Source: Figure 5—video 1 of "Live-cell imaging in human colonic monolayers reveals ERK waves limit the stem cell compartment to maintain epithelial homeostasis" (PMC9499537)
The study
The authors grow human colon organoids as flat monolayers on a thin layer of Matrigel, film single cells live, and test how ERK and Wnt signalling relate to the way cells are arranged in the epithelium. The line used here, GiLA1, comes from a patient's adenomatous polyp.

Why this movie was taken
It is the uninduced control for an experiment in which doxycycline switches on GFP-tagged oncogenic KRAS G12V. The cells carry the inducible construct but get no doxycycline. Filming begins after the cells have formed a monolayer. Left panel (label: W1 SoRa - Far Red): H2B-iRFP670, which marks nuclei and chromatin, in white. Right panel (label: W1 SoRa - Green): GFP-KRAS G12V, which reports expression of the construct, same field. The printed clock runs from 0 to 22.3 h; the frame interval is not stated. Scale bar 100 µm.

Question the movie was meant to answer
Without induction, how are the cells of the monolayer arranged over about 22 h, does that arrangement change, and is there any GFP signal?

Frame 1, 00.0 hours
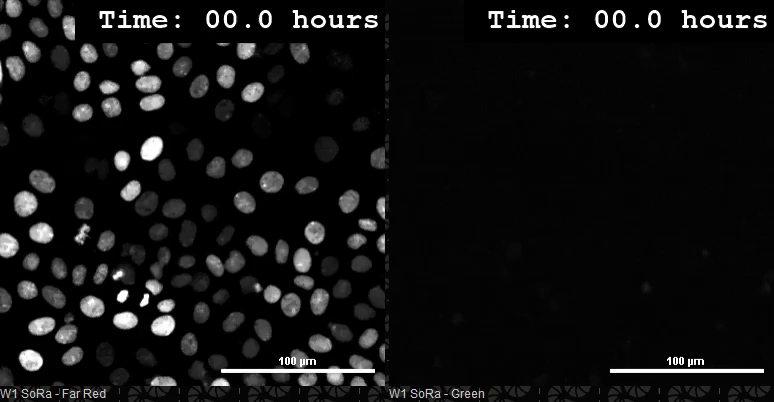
These are human colon epithelial cells from an adenomatous polyp, grown as a flat sheet on Matrigel. Such cells normally hold each other through lateral junctions, anchor to matrix basally, divide within the sheet and shed dying neighbours. Adenomas usually carry Wnt-activating mutations, often in APC. KRAS G12V stays largely GTP-bound and drives the RAF-MEK-ERK cascade; here it sits behind a doxycycline switch left off, so the movie tests how the sheet behaves without the oncogene and whether the switch leaks.

At the start the cells form a proliferating monolayer. Most nuclei are smooth ovals about 15 µm long, lying side by side with little overlap, as expected of one layer of spread cells. Spacing is uneven: nuclei crowd in the lower half and thin out above, though some apparent gaps may hold cells with little H2B, since reporter level varies widely between cells. One cell has condensed its chromosomes into a ragged, probably prometaphase, cluster. Nearby, two small, intensely bright chromatin masses could be separating sisters or pyknotic nuclei, and another compact clump beside a dim nucleus is equally ambiguous. The GFP-KRAS channel is nearly dark, its few faint specks matching no nucleus-sized or cell-outlining pattern, so there is no clear expression.

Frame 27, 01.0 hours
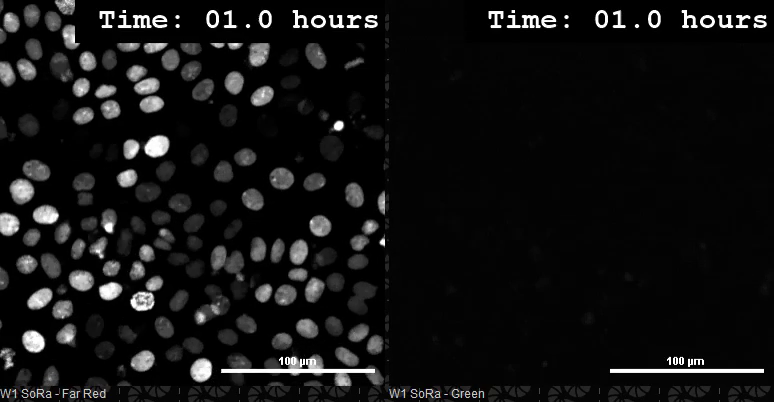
The sheet is renewing itself, with cells entering and completing mitosis while others probably die. The ragged chromosome cluster congressed into a metaphase plate by about 0.3 h, and by 0.7 h its sisters had separated within the plane of the sheet; they now reform small nuclei. The two intense masses, earlier left open as sisters or pyknotic nuclei, were sisters, because they decondensed and enlarged into textured nuclei. A bright neighbour has condensed its chromatin in prophase, and a metaphase-like plate and a ragged cluster mark two more mitoses. By contrast, compact clumps between the lower nuclei, and a round body that appeared in the sparse region by 0.3 h, have stayed dense, suggesting apoptotic chromatin.

Crowded lower-left cells moved roughly 10–20 µm toward the sparser area while the upper nuclei barely shifted, so this is tissue movement, not stage drift. Crowding pressure or active crawling could drive it. GFP-KRAS remains undetectable.

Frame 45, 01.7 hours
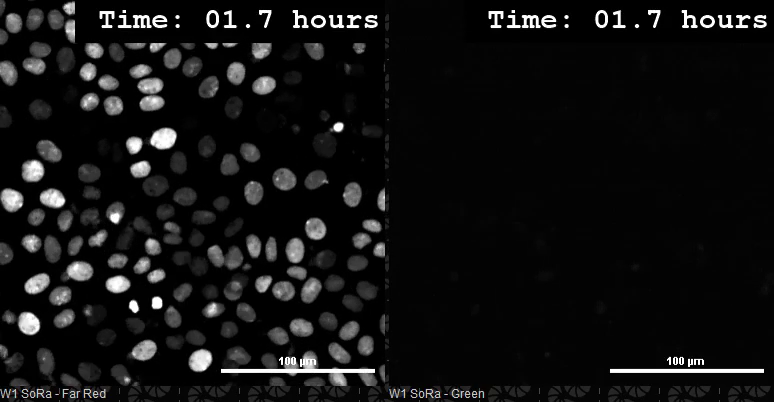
The sheet keeps renewing itself by quick, planar divisions. The cell last seen in prophase aligned its chromosomes into a plate by 1.3 h and had parted them into two dense sets about 15 µm apart by 1.7 h. The sets separated across the plate and stayed in focus, so the spindle lay in the plane of the sheet, probably oriented by lateral cortical cues, and both daughters should remain in the monolayer. The ragged cluster at the left edge also formed a plate; two dimmer bodies nearby may be its daughters.

The dense bodies that did not open up as nuclei support apoptosis. The clump against one central nucleus now lies more within that nucleus's outline, so its neighbour may have engulfed it, or it may simply lie above.

Cells on the left moved another 10–15 µm toward the sparse area and upper-left neighbours now move too, while the right side scarcely shifts: regional, coordinated flow. GFP-KRAS remains undetectable.

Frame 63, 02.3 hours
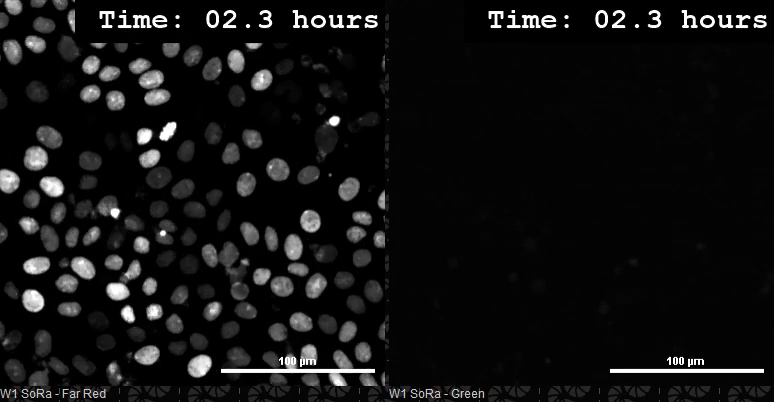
The sheet keeps cycling without the oncogene. A large, bright nucleus beside the two small, bright nuclei near the sparse area was still mostly smooth at 1.7 h. Its chromatin had condensed into separate clumps by 2.0 h, and by 2.3 h its chromosomes formed a slightly ragged plate, so spindle attachment and alignment took about 20 minutes. The sisters that had just separated at 1.7 h decondensed into enlarged, textured nuclei and stay side by side in the sheet.

A small, dense round body appeared beside two dim nuclei by 2.0 h although no nucleus there had visibly condensed; it is probably an apoptotic fragment that moved into focus or was carried in. The clump against the central nucleus now sits at its edge, which weakens the idea of engulfment. Dim fragments scattered in the sparse region suggest more dying cells or debris.

Left-side cells advanced another 8–15 µm, and right-central cells beside the sparse area now shift 5–8 µm too, while the lowest cells barely move. GFP-KRAS remains undetectable.

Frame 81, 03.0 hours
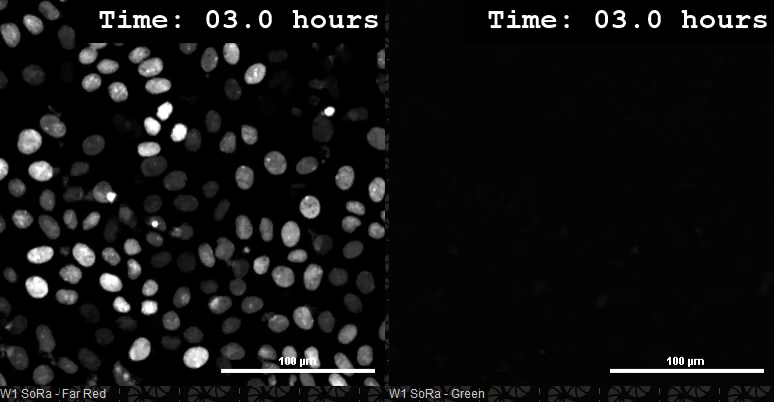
The control sheet adds two more cells by planar division. The metaphase cell at the edge of the sparse region separated its chromatids perpendicular to the plate by 2.7 h, leaving compact sets about 15 µm apart. By 3.0 h both sets had broadened as nuclei re-formed. One daughter lies in the sparse space, so division may help populate it; no new division figure is clear.

The dense round body still has not opened up and now overlaps one dim nucleus, which favours apoptotic chromatin, either engulfed or lying above. A brighter, grainy patch beside another dim nucleus nearby may be debris.

Nearly all cells, including the lower ones, moved the same way: about 9–13 µm at left, 3–9 µm elsewhere. The unequal steps indicate tissue movement, but some stage drift may now add to it. Nuclei on opposite sides of the sparse region travelled together, so this flow shifted the region without closing it. GFP-KRAS remains undetectable.

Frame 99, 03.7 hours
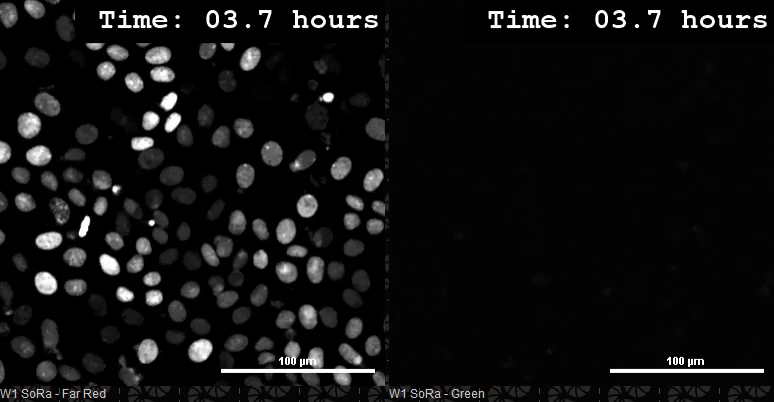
Two more cells are entering mitosis next to each other in the crowded left half, so division continues without KRAS G12V. One bright nucleus was intact at 3.0 h, had broken into a ragged prometaphase cluster by 3.3 h, and formed a tight metaphase plate by 3.7 h, as kinetochore capture brought its chromosomes to the spindle equator. The plate is seen edge-on, predicting another planar division. Its dimmer neighbour has developed coarse chromatin grains, probably prophase. The daughters that separated at 2.7 h now have smooth, elongated nuclei.

Both dense chromatin bodies have slipped off the nuclei they overlapped, which weakens engulfment; they are more likely apoptotic remains lying over or between living cells.

Upper and left-middle cells advanced about 9–15 µm toward the top, whereas several lower cells moved about 5–7 µm mainly sideways and some right-side cells barely moved. Such divergent paths favour tissue flow over simple stage drift. GFP-KRAS remains undetectable.

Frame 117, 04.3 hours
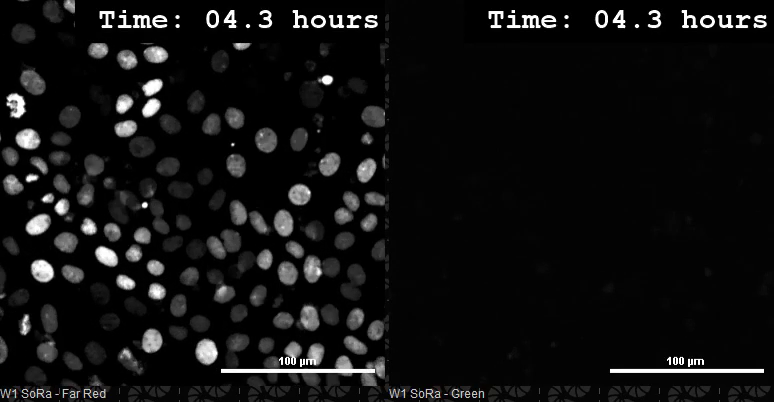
The two neighbours that entered mitosis have each divided within the sheet, about one frame apart. The brighter cell had parted its chromatids by 4.0 h. Its daughters then moved from about 18 to 22 µm apart and are filling out as nuclei. The dimmer neighbour was indeed in prophase: it had aligned a plate by 4.0 h and shows two compact sets about 17 µm apart now, roughly perpendicular to that plate.

At the upper left edge, a nucleus that turned grainy by 4.0 h now shows its chromosomes as a ragged ring. This is probably a prometaphase rosette around a nascent spindle viewed near its pole, so the spindle may still have to tilt into the sheet plane. A dim nucleus at the lower left apparently condensed into a ragged plate.

One dense clump faded, by degradation or leaving focus; the round one persists. Upper left cells advanced another 13–16 µm, while lower right cells moved 2–4 µm, so the regional flow continues. The GFP channel shows a very faint patch over one large right-central nucleus. Brighter H2B nuclei lack it, so it is not simple bleed-through; weak promoter leak or autofluorescence could explain it.

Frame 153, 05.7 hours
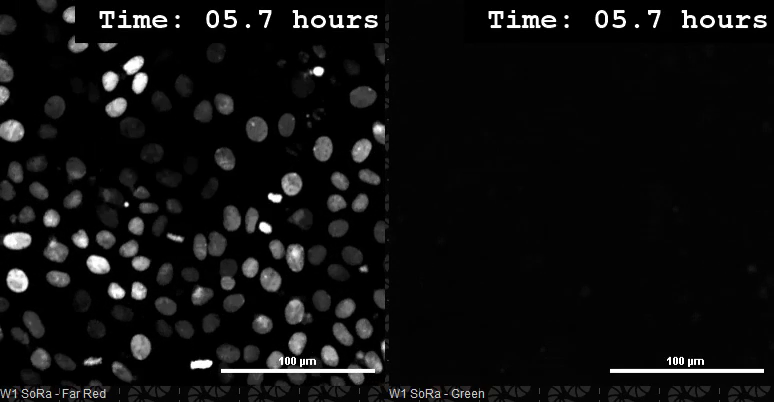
The uninduced sheet enters a burst of mitosis. Four cells, far enough apart that this is probably coincidence, condensed their chromosomes between about 4.7 and 5.3 h. The right-central cell went from a ragged prometaphase cluster at 5.0 h to a plate at 5.3 h, and its two chromatid sets are now about 20 µm apart. Their axis is not quite perpendicular to that plate, so the spindle probably rotated before or during anaphase. The other three cells, one bright and two dim, now hold edge-on metaphase plates, predicting planar divisions.

The earlier rosette became an edge-on plate by 4.7 h, supporting spindle tilt into the sheet; one daughter nucleus re-formed, while its sister probably lies outside the field. Both earlier daughter pairs decondensed.

The faint GFP-channel patch belongs to the right-central cell. It strengthened to 4.7 h, then left the chromosomes when mitosis began at 5.0 h, so the signal is soluble in the nucleus rather than bound to chromatin. Membrane-anchored KRAS should not behave this way.

The flow now diverges: upper cells moved about 9–18 µm upward and leftward, while many lower cells moved downward and leftward. The sheet therefore stretches between them, which may relieve crowding.

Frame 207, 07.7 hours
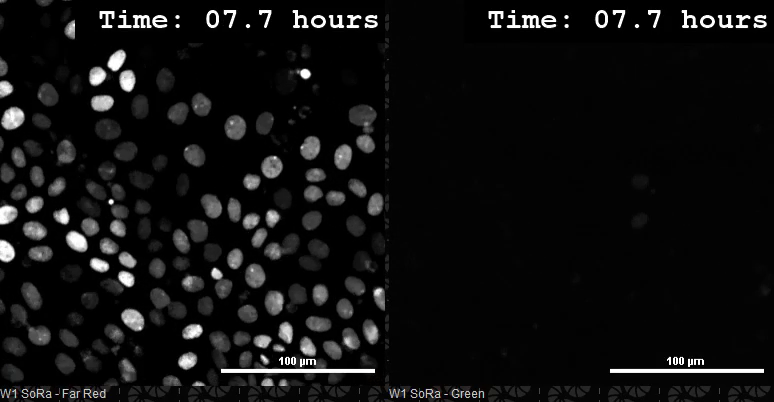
The uninduced sheet completes its mitotic burst, and the faint nuclear GFP-channel signal passes to two daughters. The bright metaphase cell near the lower edge had split perpendicular to its plate by 6.0 h, leaving daughters about 20 µm apart in the sheet. The dim central plate probably did likewise. Another right-central cell went from prometaphase at 6.3 h to a plate at 6.7 h and separated chromatids by 7.0 h. About 40 µm to its left, a small nucleus brightened and shrank without dividing, probably pyknosis.

The patches fill the two sister nuclei from the 5.7 h anaphase. They returned at 6.0 h, once the nuclei had re-formed, and grew about fourfold by 7.7 h, while H2B in the same nuclei did not rise. Equal inheritance by both sisters points to something made or stored in the mother: weak promoter leak or an autofluorescent compound. KRAS normally sits at the plasma membrane, so intact GFP-KRAS is unlikely to give this nuclear shape.

Lower-left cells now moved about 18–20 µm mostly upward, outpacing the upper cells, so the earlier stretching was transient.

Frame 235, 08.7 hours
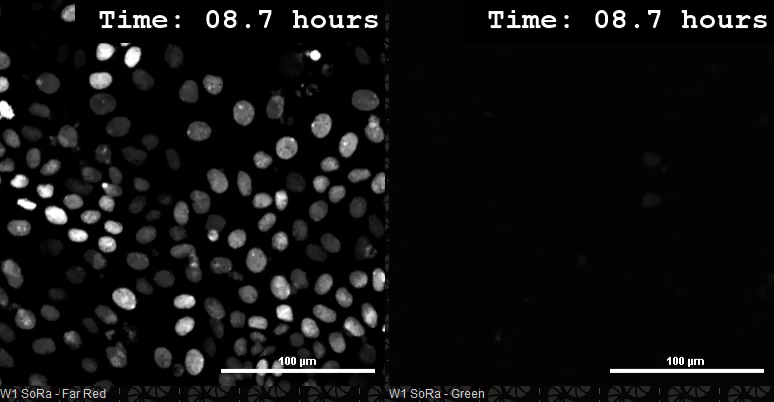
The uninduced sheet starts another round of division while a dying nucleus keeps condensing. In the crowded left region, a nucleus that was still coarse-grained at 8.3 h held an edge-on metaphase plate, about 12 µm long, by 8.7 h, which again predicts an in-plane division. A bright nucleus at the left edge condensed into a ragged, probably prometaphase, cluster. The daughters from the lower-edge anaphase at 6.0 h stay side by side as full, textured nuclei.

The pyknotic nucleus rounded, and its dense area fell to less than half its size at 6.7 h without dividing. It stays intensely bright, so its chromatin is compacting rather than dispersing, which supports apoptosis. Nearby, grainy chromatin now lies between two living nuclei, probably apoptotic debris.

The GFP-channel patches follow the same two sister nuclei; they peaked near 8.0 h and have begun to fade, so any leak is not building up. A weaker speck overlies the grainy debris, which makes autofluorescence plausible there but does not explain the sisters.

Cells moved about 9–22 µm upward, fanning leftward on the left and rightward on the right; stage drift alone cannot produce this.

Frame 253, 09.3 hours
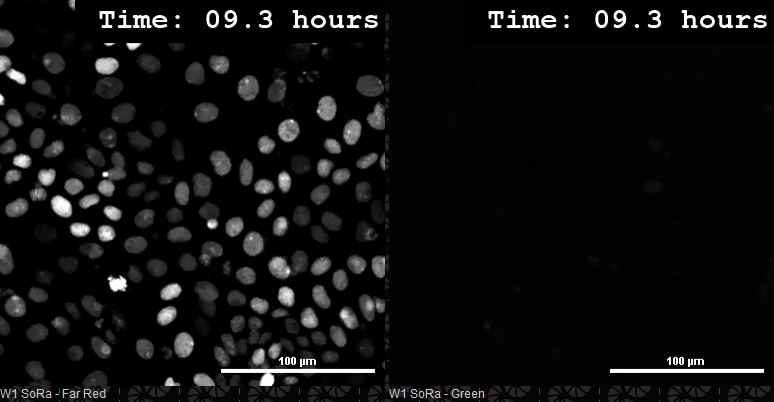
The uninduced sheet keeps dividing, and a patch of small, tightly spaced nuclei has come into view near the lower edge, carried upward by the flow. Its nuclei are clearly smaller than those around it, so its cells probably occupy less area each.

A large nucleus in the lower left was rounded and coarse-grained at 9.0 h and is now a ragged chromosome cluster, so its envelope probably broke down within about 20 minutes as it entered prometaphase. The left-edge cell parted its chromatids by 9.0 h; the two sets, initially about 10 µm apart, are now nearly 20 µm apart, as expected of anaphase elongation. The neighbouring metaphase plate is gone, probably replaced by two nuclei about 20 µm apart, though this pairing may be wrong.

Grainy chromatin between living nuclei dimmed and broke up, fitting apoptotic clearance, while the dense round body beside a dim nucleus persists.

The GFP-channel patches still travel with the two sister nuclei and have faded by about a third since 8.7 h.

All cells moved about 6–13 µm upward, the upper ones veering right and lower-middle ones left. Some shared drift is possible, but the sideways divergence requires tissue flow.

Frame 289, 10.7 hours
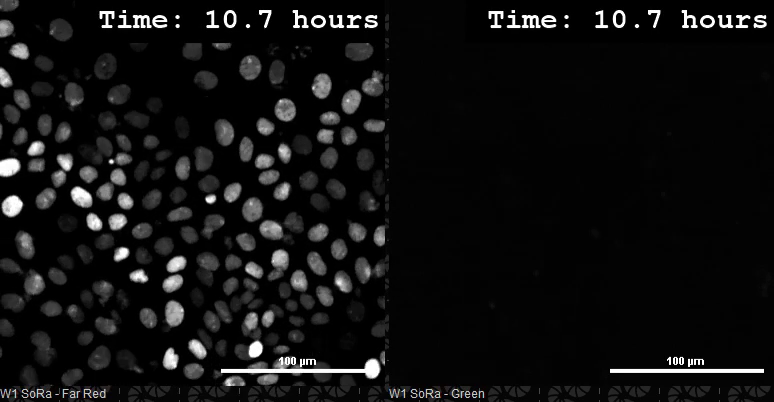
The uninduced sheet completes another planar division and carries its crowded patch further in. The lower-left prometaphase cell aligned its chromosomes into an edge-on plate by 9.7 h and split them roughly across it by 10.0 h. The two chromatid sets went from about 16 to 20 µm apart by 10.3 h. They are now slightly broader but still small, as expected of daughters re-forming nuclei within the sheet. The patch at the lower right of centre is now plain: its nuclei cover about 70–80 µm², against about 125 µm² elsewhere.

The GFP-channel signal in the two sister nuclei sank almost to background by 10.3 h and is now gone. H2B in both nuclei stayed steady, so a focus change is not the cause; the fluorescent material was lost or diluted, which argues against sustained promoter leak.

The dense, apoptotic-looking body persists, while a bright fragment against a right-central nucleus faded, perhaps through breakdown.

Cells moved about 11–22 µm, mostly upward, with left-side cells now veering right, reversing their earlier leftward spread. Lower-central cells generally outpaced the uppermost ones, so the flow now compresses tissue between them, though shared drift may add to the upward movement.

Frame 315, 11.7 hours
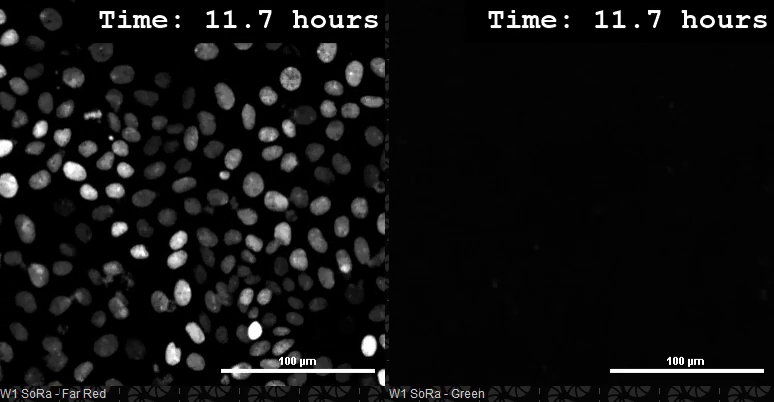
The uninduced sheet keeps dividing, with another cell entering mitosis in the crowded upper left. Its dim nucleus was still intact at 11.0 h and had broken into ragged clumps by 11.3 h, and its chromosomes form an edge-on plate about 11 µm long by 11.7 h. Prophase to metaphase thus took well under an hour, again predicting a planar division. The lower-left daughters from the 10.0 h anaphase stay about 20 µm apart while their nuclei round out and regain texture, consistent with decondensation in G1.

Irregular, grainy chromatin beside lower-left nuclei looks more fragmented, probably apoptotic debris being broken down. The dense round body still travels with its neighbours but looks smaller, through breakdown or a focus change.

Nearly all cells moved upward, but upper cells advanced about 18–24 µm, lower-central ones 11–15 µm and some lower-left ones only 6–10 µm. Shared drift may contribute, but this gradient stretches the sheet, so the earlier compression was transient. GFP-KRAS remains undetectable, and the earlier sister-nucleus patches have not returned.

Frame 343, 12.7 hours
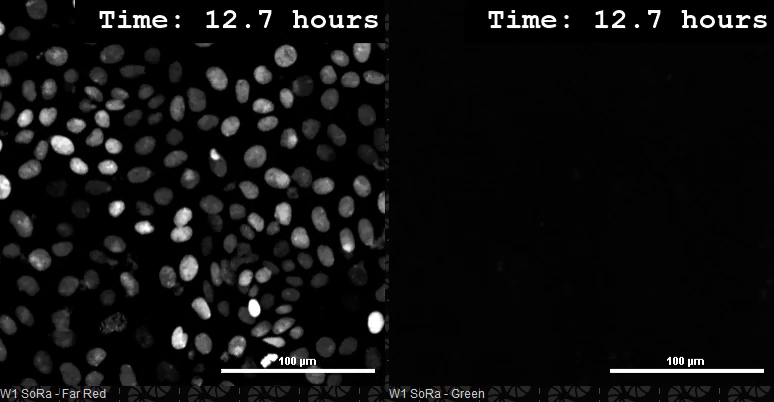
The uninduced sheet finishes one division and starts more. The upper-left metaphase plate persisted to 12.0 h but was gone by 12.3 h, with small, elongated nuclei now in its place, probably its daughters. A large lower-left nucleus, smooth at 12.3 h, now shows thread-like grains, so its chromatin condensed into prophase within about 20 minutes. At the lower edge, chromosomes form an intensely bright, ragged prometaphase or early metaphase cluster, probably from the textured nucleus there at 12.3 h.

The dense chromatin body left by the nucleus that became pyknotic near 6.7 h has travelled with the sheet ever since. It reached the end of a dim nucleus by 12.3 h and now caps it, having changed from round to crescent or teardrop. A living neighbour may be engulfing apoptotic remains, though simple overlap is possible. A smaller dense speck in the crowded left disappeared, through breakdown or loss of focus.

Most cells moved 11–19 µm upward, upper-left ones also leftward, while some left-edge cells moved only 3–4 µm, so regional flow continues. GFP-KRAS remains undetectable.

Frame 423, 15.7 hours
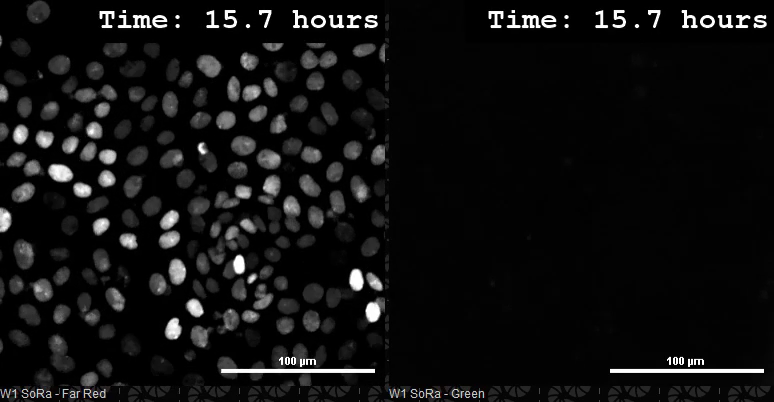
The uninduced sheet keeps dividing, now also inside its packed patch, while its flow turns into a broad shear. The lower-left prophase cell had aligned a plate by 13.0 h, and two nuclei about 20–25 µm apart lay there by 13.7 h, probably its daughters. The lower-edge cell was in anaphase by 13.0 h. An upper-central nucleus with thread-like prophase chromatin at 14.0 h held a plate by 14.3 h and two chromatid sets by 14.7 h. In the patch, chromosomes condensed by 14.3 h, formed a plate by 14.7 h and parted by 15.0 h, so crowded cells can finish mitosis. By 15.7 h slender nuclei there begin to lie in curved rows.

The dense body is now a hollow crescent that has stayed beside the same dim nucleus for three hours. Apoptotic remains held by, or inside, that neighbour would explain this, but engulfment is unproven.

Left-side cells reversed and moved about 12–20 µm downward, whereas lower-central and right cells rose 20–30 µm. Stage drift cannot produce such opposed paths; neighbouring cells probably pull and push one another.

The GFP-channel signal returned faintly in the same two sister nuclei, peaking near 15.0 h with steady H2B, so it waxes and wanes within one lineage.

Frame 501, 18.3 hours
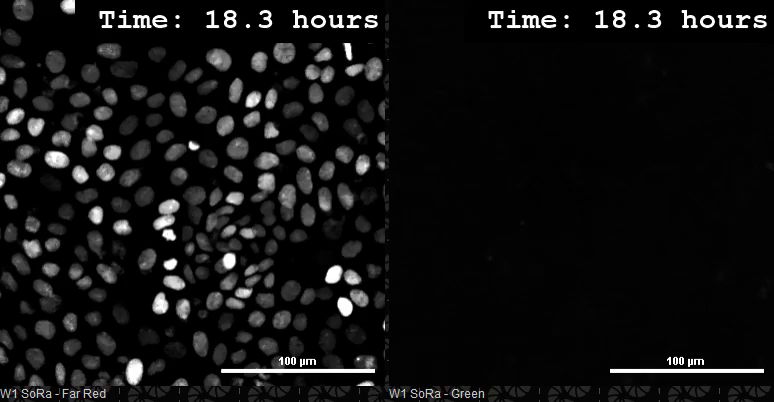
The uninduced sheet keeps adding cells in its plane while its packed patch tightens. By 17.3 h about 17 nuclei lie within 30 µm of the patch centre, against about 12 at 12.0 h, and they are roughly half the area of nuclei around them, many slender and curving in arcs. Two small cells inside held metaphase plates at 17.3 h, so division as well as packing feeds the patch. Such compact clusters resemble the crypt-like, proliferative foci of mouse intestinal monolayers on thin Matrigel [PMC6625996], but identity here is a guess.

Just left of it, a bright nucleus became a ragged prometaphase cluster by 17.7 h and a plate by 18.0 h, and has now split across that plate, its sets about 19 µm apart. A lower-left nucleus in prometaphase at 17.3 h gave two small nuclei by 18.0 h. A new plate stands near the upper right edge. The dense body is more compact but has not cleared.

Upper-left cells drifted downward until about 17 h, then moved up and left, while lower-right cells moved about 15–18 µm leftward, toward the patch. Two bright nuclei there vanished and returned, so that margin probably left focus.

The two sister nuclei still carry a very faint GFP-channel signal.

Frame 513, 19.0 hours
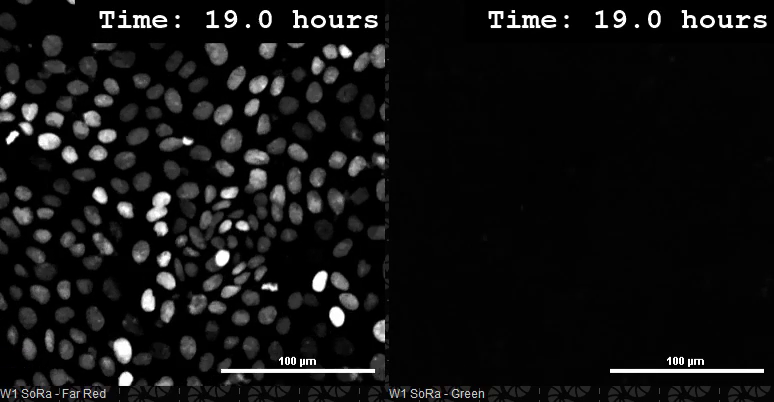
The uninduced sheet enters another cluster of mitoses. At the right of the packed centre, a smooth nucleus condensed into a ragged prometaphase rosette by 18.7 h and now holds an edge-on metaphase plate about 10 µm long, predicting a planar division. At the left edge, a nucleus that was grainy at 18.7 h has probably become the bright plate there now. A third nucleus, at the lower margin of the crowd, has coarse, thread-like chromatin, as in prophase.

Both daughters in the bright column are filling out as nuclei, about 20 µm apart. The upper-right plate is gone, with two small nuclei about 10 µm apart probably its daughters.

Upper-left and lower-left cells moved about 9–21 µm, mostly upward, whereas lower-right cells moved 8–11 µm left and slightly downward and central cells only about 5–6 µm. Cells to the right therefore keep closing on the centre, which may sustain its crowding. The small, dense apoptotic-looking body persists. The only GFP-channel signal beyond specks is the very faint nuclear patch in the two sisters, so there is no clear GFP-KRAS expression.

